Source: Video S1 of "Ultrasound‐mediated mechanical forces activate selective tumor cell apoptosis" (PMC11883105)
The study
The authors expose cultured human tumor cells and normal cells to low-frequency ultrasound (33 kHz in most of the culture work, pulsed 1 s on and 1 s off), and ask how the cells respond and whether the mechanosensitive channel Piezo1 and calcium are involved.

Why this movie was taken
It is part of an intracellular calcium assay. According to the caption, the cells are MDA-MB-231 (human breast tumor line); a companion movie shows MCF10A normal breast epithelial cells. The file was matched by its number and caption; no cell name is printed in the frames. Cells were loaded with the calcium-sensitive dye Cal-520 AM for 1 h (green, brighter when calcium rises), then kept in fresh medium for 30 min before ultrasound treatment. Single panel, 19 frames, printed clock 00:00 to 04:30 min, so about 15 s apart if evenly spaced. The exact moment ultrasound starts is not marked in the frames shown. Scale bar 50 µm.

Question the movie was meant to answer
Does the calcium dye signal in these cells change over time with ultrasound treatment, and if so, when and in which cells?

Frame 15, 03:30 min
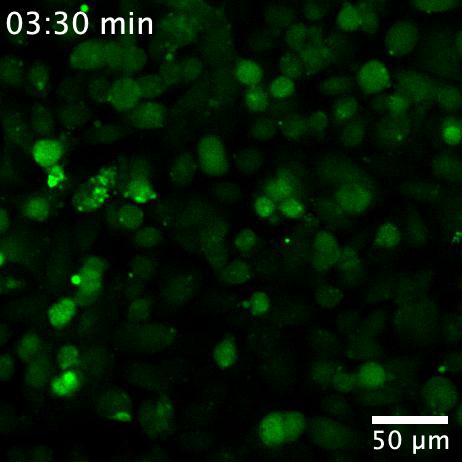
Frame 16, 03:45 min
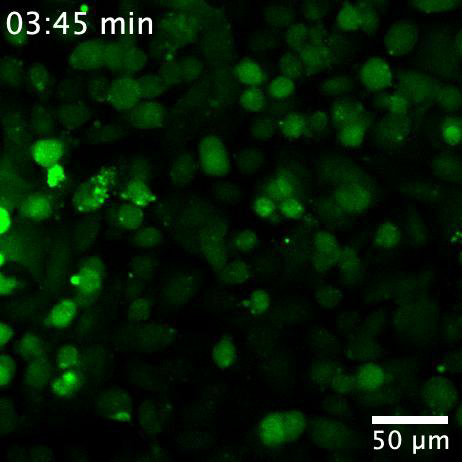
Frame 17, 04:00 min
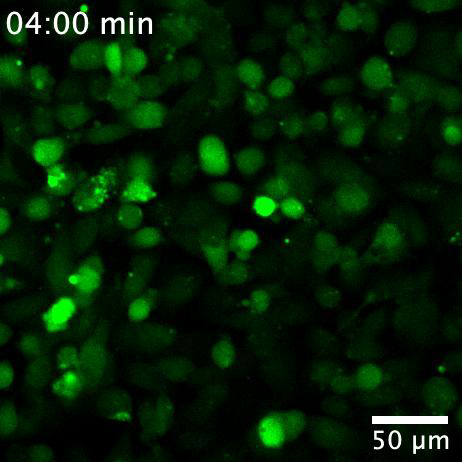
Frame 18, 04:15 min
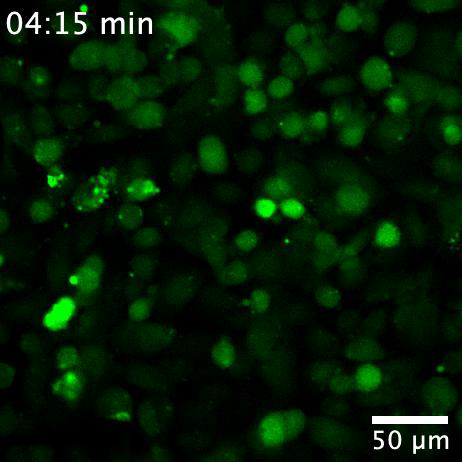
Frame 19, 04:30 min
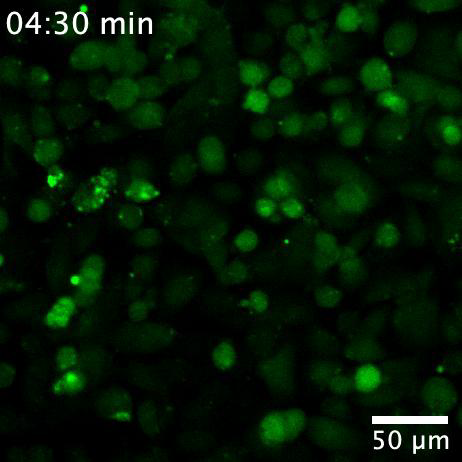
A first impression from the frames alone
A late, patchy intercellular calcium wave that enters from the left instead of a simultaneous response. Seen: after more than three minutes of scattered single-cell flashes, left-side cells rise at 03:30, a strip of edge cells at 03:45, left-interior and central cells at 04:00, and upper-centre and right-hand cells at 04:15. Cells behind mostly recover within one or two frames. The earlier notes put the pace at roughly 5-10 µm/s. Inference: a pressure field acting on all cells alike would predict near-simultaneous responses, so a local trigger outside the view plus relay (released ATP, gap junctions) or a spreading mechanical disturbance fits better. The background expects a calcium change but does not mention a travelling, regional one. It happened once and its link to ultrasound is unknown.

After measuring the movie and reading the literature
Late calcium wave crosses tumor cell sheet
In one movie of breast tumor cells, the late rise in calcium is not a response of all cells together: it starts at the left edge and spreads to the right over about one minute, involving 78 of 149 cells, and has mostly faded when the film ends; what set it off, including whether ultrasound did, is untested.

First, the limits. This is one event in one field. No sham, marked ultrasound onset, blocker, Piezo1-knockdown calcium trace or second MDA-MB-231 movie exists, so cause and mechanism are untested.

What is seen: MDA-MB-231 cells are quiet for three minutes apart from isolated flashes (0-5 of 149 cells per frame). Calcium then rises at the middle of the left edge at 03:15, and activity spreads to the right by 04:15-04:30. Of 149 cells, 78 respond. Their onsets are ordered from left to right (rho 0.66); the order holds in 60 µm blocks (0 of 10,000 shuffles), in both halves of the field and without the left 100 µm. Early flashes and MCF10A flashes show no such order. Responses are brief, and the responding fraction falls from 25 of 32 at the left to 6 of 27 at the right.

What speaks against a clean front: 38 of 78 cells start in the same frame across 6-255 µm, seven fire ahead and eight behind. Speed is therefore only about 3-10 µm/s. Dimmer cells respond more often, so some patchiness may be dye load or dead cells.

Drift, gain, focus and chance do not explain the order. The 4.6 cm wavelength makes a field of 300 µm nearly uniform, so independent direct responses should not be ordered. A diffusible messenger from an off-view source fits best (65%); ATP is the likeliest (50%), from blocker work in PC-3, gap-crossing waves and P2Y2 dependence in MDA-MB-231. Against it, MDA-MB-231 relay scratch signals poorly, and known ultrasound waves are prompt and about ten times faster. Slow fluid transport is not excluded.

The paper reports a late rise but not its spread. Fig. 3i's last panel is the peak of this wave, and Fig. 3j stops there, whereas this field falls from 1.52 to 1.10 by 04:30. The five-field mean also rises late, which favours something repeatable; those fields cannot be examined. MCF10A show no wave (1 movie), but cover 24% of the field against 59%, so density alone could matter.

Calcium waves under ultrasound in invasive cancer cells are published (PMC5545605). What remains new is a late, slow example in MDA-MB-231 in a kilohertz experiment. The deciding test is 1 frame/s imaging with sham, logged onset, apyrase, P2Y2 antagonist, Piezo1 knockdown and density-matched MCF10A.

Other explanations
1. Slow fluid transport, streaming or handling that carries a stimulus from the left, about 15%. For: one direction. Against: no displacement of the cells, which does not measure flow. Not excluded.
2. Gap-junction relay, about 8%. For: slow, local order; nearest responders agree in time (5.5 vs 8.9 s shuffled). Against: silent cells intermixed; not needed in other lines. No blocker here.
3. Each cell responding directly to ultrasound with its own delay, about 7%. For: 38 of 78 start in one frame. Against: wavelength 4.6 cm makes the field nearly uniform over 300 µm, yet onset is ordered (0/10,000 block shuffles). Direct Piezo1 action at the source, or a local field gradient from bubbles or streaming, is not excluded.
4. Focus, gain or display artefact, <3%: right side is flat while left rises.
5. Chance cluster of spontaneous flashes, <2%: 0-5 cells per frame earlier, unordered.
These concern the way of spread. Separately, the trigger may be ultrasound, a dying cell, handling, or spontaneous; this movie cannot choose.

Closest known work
Nearest, opened: PMC5545605. Focused MHz ultrasound starts calcium waves in invasive prostate and bladder cancer lines, >1 mm, 50-100 µm/s, onset 5-25 s, crossing a gap. Same: spreading transient calcium wave in invasive cancer cells under ultrasound. Left as new: MDA-MB-231 under broad 33 kHz ultrasound, late, about ten times slower, one event, ultrasound link unproven.
PMC7325310 (opened): PC-3 waves need ATP, P2 receptors, PANX1; cites MDA-MB-231 responses to focused ultrasound.
PMC5982755 (opened): ATP/P2Y2 scratch waves in breast lines; weaker in MDA-MB-231 than in MCF10A; no ultrasound.
PMC8401269 (opened): ATP release from MDA-MB-231, MCF7, MCF10A; no ultrasound.
PMC8459596 (opened): same laboratory, ultrasound and Piezo1; no wave in passages read.
PMC8058710 (opened): cavitation bubble calcium entry through ATP and P2X in single HEK cells.
PMC7738866 (opened): focused ultrasound raises calcium in MDA-MB-231; no wave in passages read.
PMC4861979, PMC2857883, PMC5640625: listings only, not opened.

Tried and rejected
Radial origin fit: source outside the field but position poorly determined. Front law: medians speed up after frame 16, but six frames cannot fix a law. Dark gaps brighten with the wave (left 2.2 to 9.7), probably thin or out-of-focus cells, so not evidence of a messenger. Early flashers: 9 of 13 respond late, too few to use. Threshold: late responders 99, 91, 85, 78 at 0.1, 0.15, 0.2, 0.3, against 6-9 cells in an early six-frame window, so 'silent' cells are not only a threshold effect. But detection depends on brightness: in x<180 µm the dimmest third respond in 26 of 31 and the others in 17 of 30 and 18 of 31, so part of the patchiness may be dye load, dead cells or cell shape. The lower response at the far right may be partly cut off by the end of the film.

